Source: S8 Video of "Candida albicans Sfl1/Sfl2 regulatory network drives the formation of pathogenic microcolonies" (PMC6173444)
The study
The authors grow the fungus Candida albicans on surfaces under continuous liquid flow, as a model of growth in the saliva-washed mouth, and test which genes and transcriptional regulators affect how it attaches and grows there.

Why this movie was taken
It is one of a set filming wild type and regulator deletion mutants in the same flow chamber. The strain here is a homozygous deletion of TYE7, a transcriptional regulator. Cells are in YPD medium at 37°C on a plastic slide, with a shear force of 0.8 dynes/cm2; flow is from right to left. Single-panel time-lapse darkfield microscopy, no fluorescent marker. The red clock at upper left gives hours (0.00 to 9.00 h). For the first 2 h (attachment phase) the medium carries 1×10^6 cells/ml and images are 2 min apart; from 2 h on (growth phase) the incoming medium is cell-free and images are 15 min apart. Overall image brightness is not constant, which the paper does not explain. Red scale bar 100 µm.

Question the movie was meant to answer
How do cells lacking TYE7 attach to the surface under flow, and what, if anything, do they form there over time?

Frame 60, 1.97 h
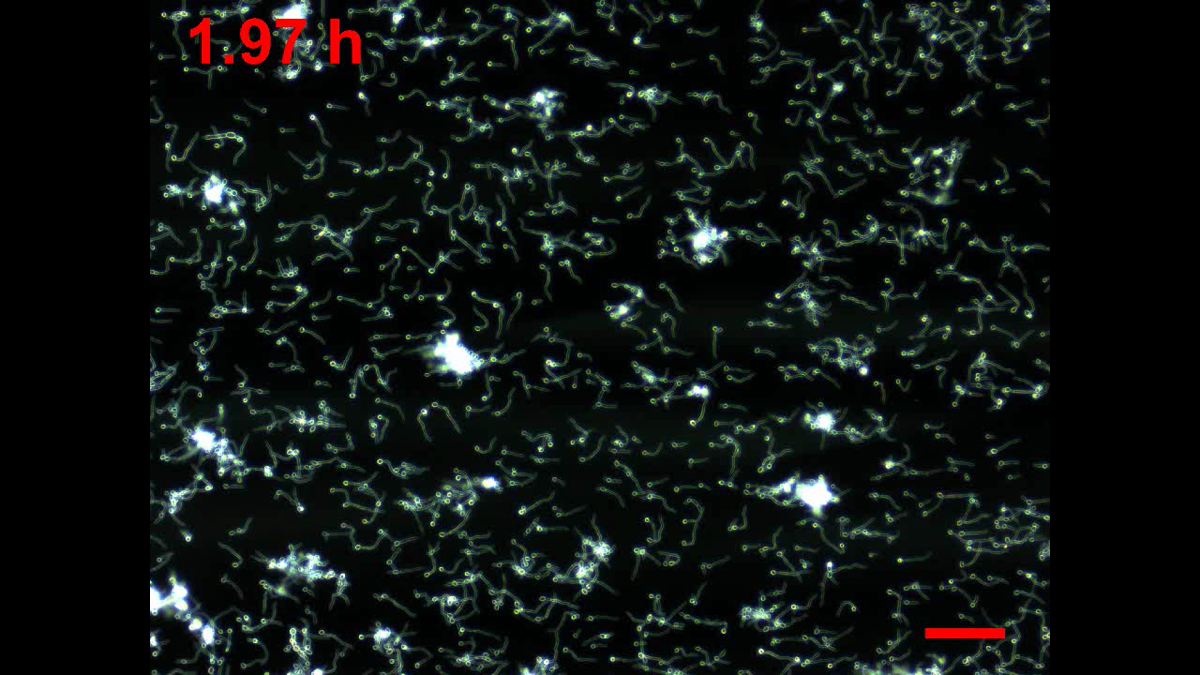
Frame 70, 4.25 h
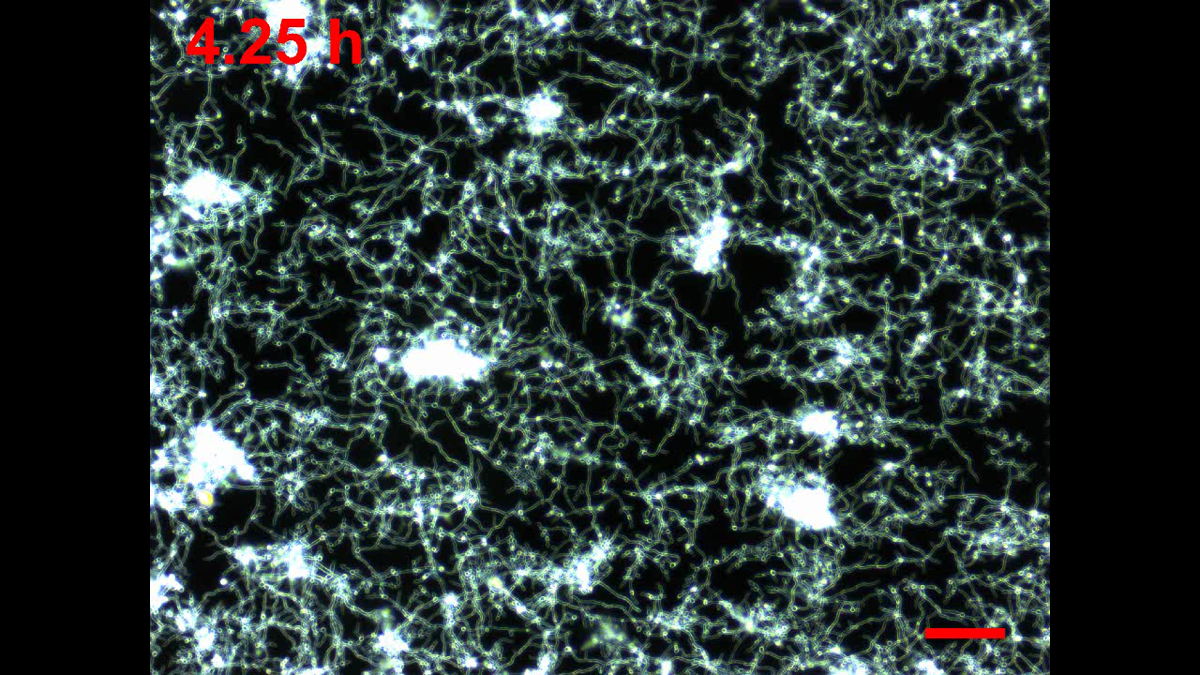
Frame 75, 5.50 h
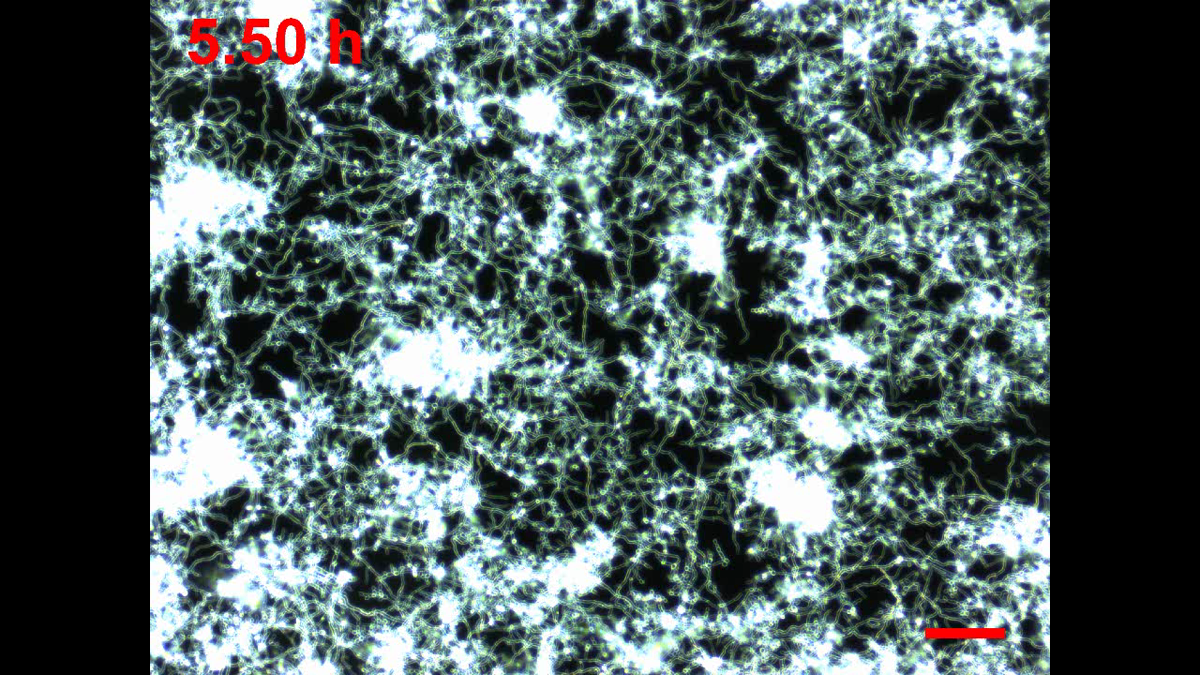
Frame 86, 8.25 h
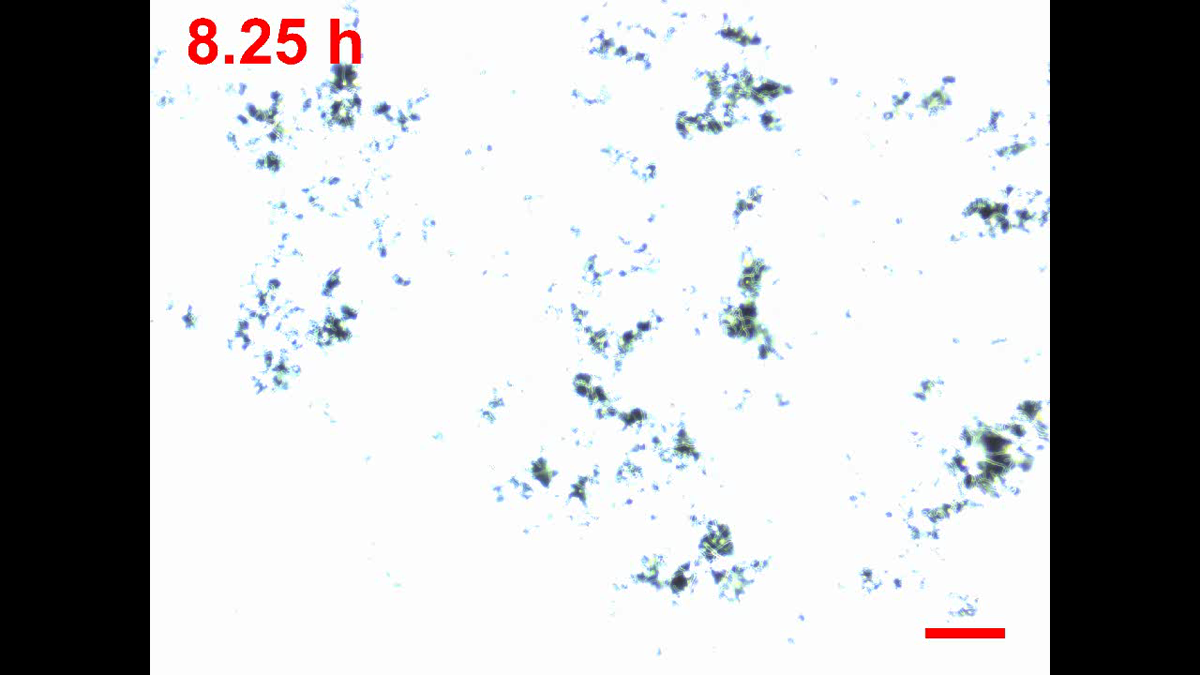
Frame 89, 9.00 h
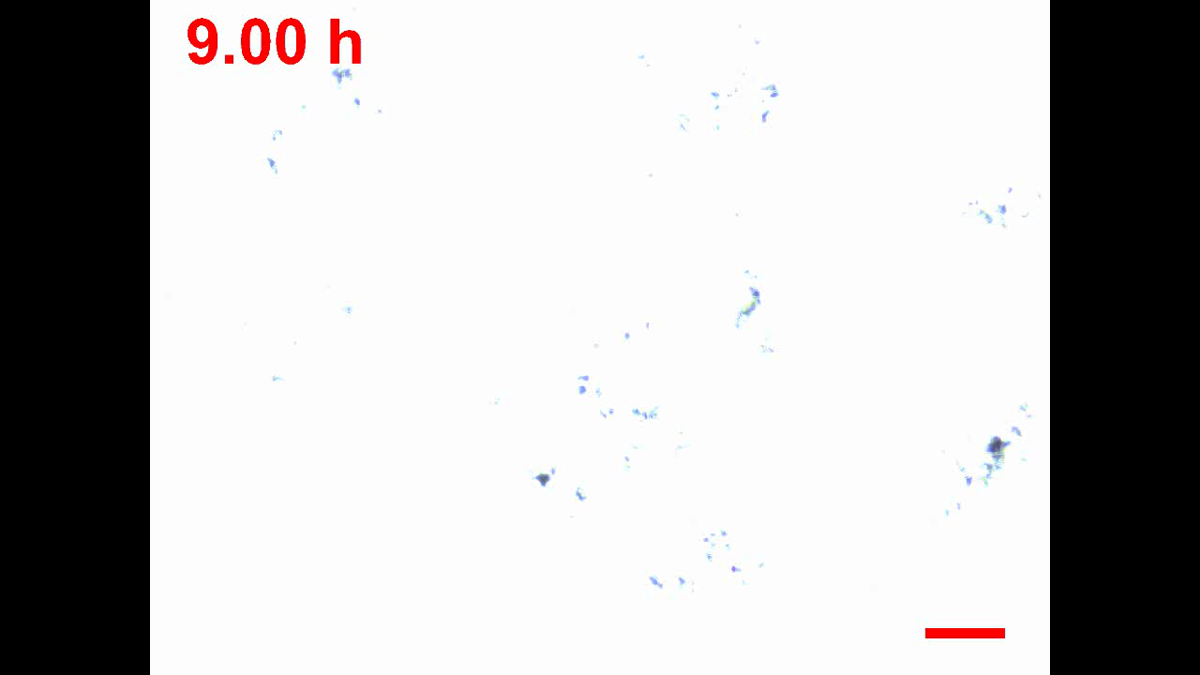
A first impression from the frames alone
Tye7 mutant forms a surface-wide hyphal mesh rather than isolated colonies. Seen: hyphae from scattered single cells link into a mesh over most of the plastic by 3.25-4.25 h (frames 66-70). This mesh then thickens everywhere, so clumps are embedded in it rather than standing alone. According to the notes, the wild-type movie shows separate colonies over only about 5% of its field at 9.00 h, and wild type at 37°C is reported to form large colonies with sparse regions between them. Inference: losing Tye7 may change biofilm architecture from microcolony to mat, not only its amount, perhaps because lone cells are no longer shed or halted. Higher early seeding is the main alternative.

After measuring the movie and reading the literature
Mutant fungus keeps its cells, forming a mesh
In one movie of fungus lacking Tye7, filaments from scattered cells join into a field-wide mesh by about 3-4 hours; denser early attachment and better holding-on both seem needed, two other mutants do the same, and the effect cannot be pinned on Tye7.

Tests that could not be run come first: there is one movie per strain, no SN250 or complemented control, and no record of flow. The one seeding test possible in the pixels came out against a retention-only reading.

The first reader's picture is right. In the Δtye7 movie germ tubes from lone cells meet, and the largest connected piece grows from 5% of fungal area at 2 h to 67% at 3 h and 99% at 4.25 h. With clumps masked, the largest piece still spans the field by 3.75 h. After about 6 h the picture is saturated and architecture cannot be read.

Wild type stays in separate clusters: 14% cover at 4.25 h, 6% at 9 h. It is not halted; cover grows about 8-15% per quiet step. But in 6 of 19 steps between 2 and 6.75 h it loses 39-49% of its pixels across the whole field. Such steps number 0 of 15 in Δtye7, 0 of 15 in Δmcm1 and 0 of 12 in Δrca1. Drift is excluded.

Seeding matters too. Δtye7 begins with about twice as many cells. Deleting its cells at random to wild-type number removes the mesh: largest piece 15% at 4.25 h and 28% at 5 h. Yet it would still cover 27% at 4.25 h, twice wild type; adding wild type's first three losses brings it to 11% and separate clusters. Retention and seeding together account for the contrast; neither alone does in Δtye7. Thinning cannot allow for growth into freed space, and removing whole objects instead of cells keeps the mesh. Δmcm1, thinned to wild-type number, still meshes (88% at 4.25 h), while Δrob1 at similar cover does not. Hyphal length itself is not clearly different by measurement, although cell shape is by eye.

Nothing here is particular to Tye7: 2 of 5 other movies show the same mesh. The wild type is CAI4 while Δtye7's isogenic parent is SN250. Why wild type sheds in bursts, biology or pump, is untested.

The paper reports high adhesion and fast, dense microcolonies for these three mutants, and Fig 5 shows the mesh without naming it. Table 3 gives no epithelial adhesion defect for Δtye7. The same group earlier described a 'very dense mesh-like network of hyphae' in Δhog1 and credited reduced detachment. What is left as new is measurement: connectivity and step-by-step loss. The finding is a further case of a known kind. The deciding experiment is SN250, Δtye7 and a complemented strain at matched density on one pump.

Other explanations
Higher seeding as the main cause of the mesh (about 35%). For: about twice as many Δtye7 as WT bright peaks (600 vs 287 at 1 h; 830 vs 402 at 2 h), and cell-level thinning abolishes the mesh to 5 h in Δtye7 and also Δrca1 (12% at 4.25 h, 20% at 5 h). Against: Δmcm1 thinned to WT count (keep 82%) still meshes (88% at 4.25 h, range 63-96%; 97% at 5 h). Δrob1, with similar early count (299 at 1 h), does not connect at 23-25% cover outside clumps (7-8%) where Δmcm1 does (41%). This concerns 1 movie each.

Flow disturbance in the WT run only (about 20%). For: losses are synchronous and field-wide. Against: large-loss steps also occur in Δrob1 and Δsfl1, and published WT at 37 °C is sparse between colonies.

Strain background (about 20%, may combine). WT is listed as CAI4, Δtye7 as SN819 with isogenic parent SN250. The text says both WTs form microcolonies but no SN250 movie is among the files. Δmcm1 and Δrca1 come from other collections and also mesh; Δrob1, listed in the same TF series as Δrca1, does not.

Field choice (about 15%). The group says 37 °C fields sampled sparse zones between colonies.

Display or threshold artefact (under 5%). Mesh holds at thr 25 and 40 before saturation and by eye.

A Tye7-specific change of architecture (about 8%). Not needed, as 2 other mutants match.

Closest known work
Nearest: PMC5715965 (opened), same group and rig. Hyperfilamentous Δhog1 at room temperature had 'more prevalent and homogeneous' attached cells, 'resulting in a very dense mesh-like network of hyphae', with biomass explained mainly by reduced detachment although attachment was lower than WT. Same: mesh, retention. Differs: gene, temperature, and here attachment is higher, not lower. It reports WT at 37 °C as colonies with sparse zones and detachment as continuous.

PMC6707306 (opened): Δhog1 and Δsfl1 at 23 °C, about 10-fold more late growth through reduced detachment. No TYE7, RCA1 or MCM1 hit in the passages returned.

PMC8807691 (opened): tye7 hyperfilamentous specifically under hypoxia (colonies), via Ras1/Cyr1; cites Bonhomme 2011, which concerns biofilms and could be closer, but it was not found in the searches or read.

PMC11580466 (search opening only): glycolytic regulation by Tye7 and Gal4.

Left as new: only the measured connectivity and loss-per-step for these movies, including burst-like WT loss.

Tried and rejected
Seeding as unimportant for Δtye7: rejected by cell-level thinning; my earlier reading that it was only a minor contributor is withdrawn.
Seeding as sufficient explanation of all contrasts: rejected by Δmcm1 after thinning and by Δrob1.
Whole-object retention from 2 to 4.25 h: WT 0.36, Δtye7 0.95, but the Δtye7 null is 0.78, so not used.
Stage drift in WT: rejected, best shift 0 at every step.
WT cells halted: rejected, growth between losses.
Joining WT quiet steps (0.34 cover at 4.25 h, 0.45 at 5 h, against 0.57 and 0.70 in Δtye7): extrapolated coverage only, says nothing about connectivity.
Feret as proof of longer hyphae: inconclusive.
Frames after about 6 h: saturated.
Δefg1, Δndt80 and Δsfl2 movies not opened (limit of five).

